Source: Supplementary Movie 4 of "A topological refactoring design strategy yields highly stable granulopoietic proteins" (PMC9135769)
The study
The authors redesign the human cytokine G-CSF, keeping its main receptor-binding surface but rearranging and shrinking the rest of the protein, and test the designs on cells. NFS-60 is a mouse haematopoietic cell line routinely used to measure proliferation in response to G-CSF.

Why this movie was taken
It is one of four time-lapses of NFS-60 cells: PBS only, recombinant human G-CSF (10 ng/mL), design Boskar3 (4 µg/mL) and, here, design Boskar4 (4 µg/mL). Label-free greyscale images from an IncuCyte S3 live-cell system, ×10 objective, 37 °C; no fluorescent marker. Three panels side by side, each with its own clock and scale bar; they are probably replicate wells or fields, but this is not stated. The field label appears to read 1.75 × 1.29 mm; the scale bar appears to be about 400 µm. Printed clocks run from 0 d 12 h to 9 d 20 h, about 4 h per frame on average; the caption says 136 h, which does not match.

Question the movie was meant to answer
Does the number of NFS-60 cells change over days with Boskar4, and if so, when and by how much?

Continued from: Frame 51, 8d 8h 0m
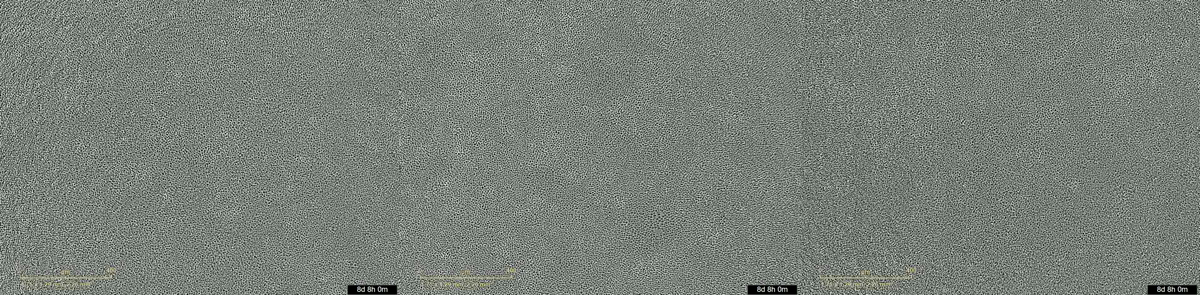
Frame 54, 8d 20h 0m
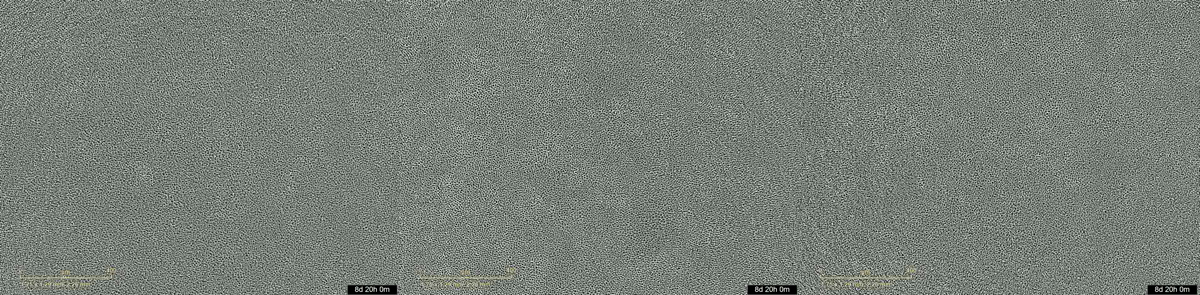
The NFS-60 sheet shows no clear change of state through 8 d 20 h: it stays closed in all three panels, and most of the packed cells only flicker between arrangements. One small bright cluster in the right panel, probably cells piled on their neighbours, keeps its place to 8 d 16 h and is only fainter at 8 d 20 h. A dip in one frame is within the flicker and focus changes seen before, so it is not evidence that the pile has slumped. The middle panel's looser patch is still faintly recognisable, so there is again little sign of net local growth.

At the early pace, 12 h would add about a quarter more cells. A plateau therefore remains the likelier reading, with division slow or balanced by loss, though stacking still prevents a count. No floor reopens and no wave of debris appears. Most cells have not broken up, but the sheet cannot show how many are alive or how strongly the receptor still signals.

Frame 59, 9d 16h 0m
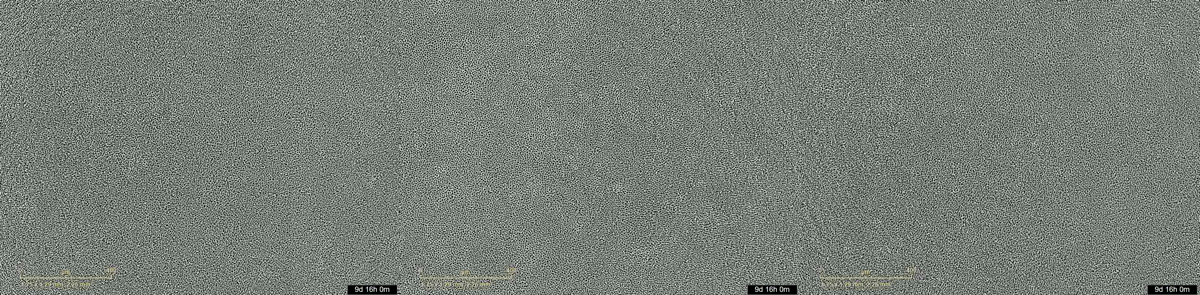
The NFS-60 sheet remains at an apparent plateau through 9 d 16 h, closed in all three panels with no clear change of state. The packed cells only flicker between arrangements, and their texture looks slightly more even by the end. Piled cells slumping into the layer could do this, but so could focus, since the coarse bands at the panel edges keep varying. The middle panel's looser patch is faint up to about 9 d 4 h and hard to pick out by 9 d 16 h, too weak a change to count as growth.

At the early pace, 20 h should add nearly half as many cells again. No comparable thickening shows, so division is probably slow or balanced by loss, though stacking still hides the true number. No floor reopens and no wave of debris appears, which argues against mass break-up of the cells, though not against death in place. Whether Boskar4 still drives the receptor, or residual signalling and slow metabolism merely sustain the cells, cannot be seen here.

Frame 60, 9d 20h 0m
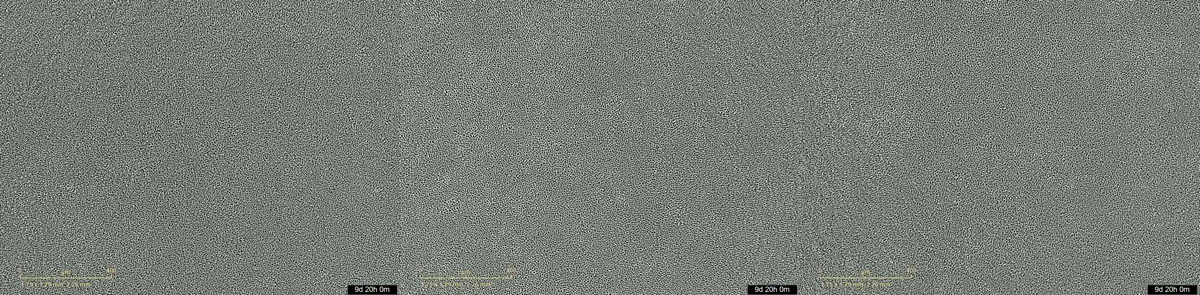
The NFS-60 sheet shows no clear change of state at 9 d 20 h, the last printed time. It stays closed in all three panels and the packed cells only flicker between arrangements, while slightly softer cell detail in places is no more than focus or compression could cause. At the early pace, 4 h would add only about 8% more cells, so this frame alone cannot tell a plateau from slow growth.

Over the whole movie, the cells multiplied plainly from about 20 h to 3 d, at least 2.1- to 2.7-fold over the 12 h level, or a little over one doubling. They then filled the remaining floor more slowly, mostly by about 6 d, and have since held with no reopened floor and no wave of debris. In the PBS movie the cells fall by a fifth or more instead, so the growth depends on Boskar4, which fits activation of the G-CSF receptor. Division then probably slowed as nutrients, acidity or ligand became limiting. Stacking hides the final number, and because untreated cells also stay in place for days, a lasting sheet does not by itself prove that the cells remain alive.

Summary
NFS-60 cells are cytokine-dependent myeloid precursors. In related work, G-CSF pairs its receptors, and JAK-STAT, Ras-ERK and PI3K-Akt signalling then drives division and blocks apoptosis. Boskar4 keeps G-CSF's main receptor-binding surface but is reported to bind through that one site (PMC12628175), so how it brings receptors together is not shown here. Earlier designs carrying the same kind of surface failed on NFS-60 cells lacking the receptor (PMC7755208).

The cells settled within 4 h and stayed sparse, round and level in number to about 16 h. They then multiplied, reaching about 1.5 times the 12 h number by 1 d 16 h, and their patches fused into a nearly complete sheet by 2 d 20 h. Bare islands narrowed slowly as cells packed, apparently piled up and shifted locally. Most closed by about 6 d. The middle panel's main gap shrank to a sliver by 7 d and stayed recognisable, faintly, beyond 8 d. Piles conspicuous at 3 d 16 h levelled into an even sheet.

From about 6 d the sheet held to 9 d 20 h without reopening or visible debris. Division was probably slow or balanced by loss, perhaps limited by nutrients, acidity or ligand.

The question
Yes, cell number rises with Boskar4. Countable cells rise 2.0- to 2.5-fold from 12 h to 2 d 20 h in the three panels, doubling in about 36 h during the second day. These are lower limits, because stacked cells escape the count. Filling continues more slowly at 3 d 16 h and 5 d 16 h; 7 d 16 h and 9 d 20 h show no clear further gain, so the later plateau is only probable.

The controls support the reading. In the PBS movie the count falls by a fifth to a third in the first three days and then levels, so growth needs the added protein. From 12 h to 1 d 16 h the cells increase about 1.5-fold with Boskar4, 1.4-fold with Boskar3 and 2.2- to 2.3-fold with G-CSF, although Boskar4 is given at 400 times G-CSF's mass concentration. The PBS movie ends at 5 d 16 h, which is the caption's 136 h; this movie's clock simply runs on, so its printed times can probably be trusted.

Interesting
1. Gaps persist beside crowded, apparently piled cells (3 d 16 h; middle panel at 5 d 16 h). Daughters may stay near their mothers through still medium or weak adhesion: untreated clusters also hold their outlines for days, and related assays immobilised NFS-60 cells on the surface (PMC7755208). The middle panel's longest-lasting gap also lies against a thin line, perhaps a fibre or scratch that excludes cells. The gaps are clear; the cause is a moderate guess. Tracking sparsely labelled clones, with and without gentle mixing, would test it.

2. The piles fade between 3 d 16 h and 7 d 16 h. Piled cells may slump sideways, or daughters may fill the spaces between piles. The first would add cover without adding cells. Confidence is low to moderate, since focus also varies. Confocal stacks of nuclear-labelled cells would give layer depth and number.

3. The sheet persists to 9 d 20 h after visible expansion ends. Persistence alone is weak evidence of life, because untreated cells also stay in place without debris, though they become small, pale and nearly fixed. Here, separate cells in the last gap keep dark centres and change places to at least 7 d 16 h, so survival to then is moderately supported; later survival is a guess. Survival may need less receptor signalling than division. Viability dyes, EdU, and phospho-STAT measurements after Boskar4 washout, JAK inhibition, or separate replenishment of medium and ligand would test this.

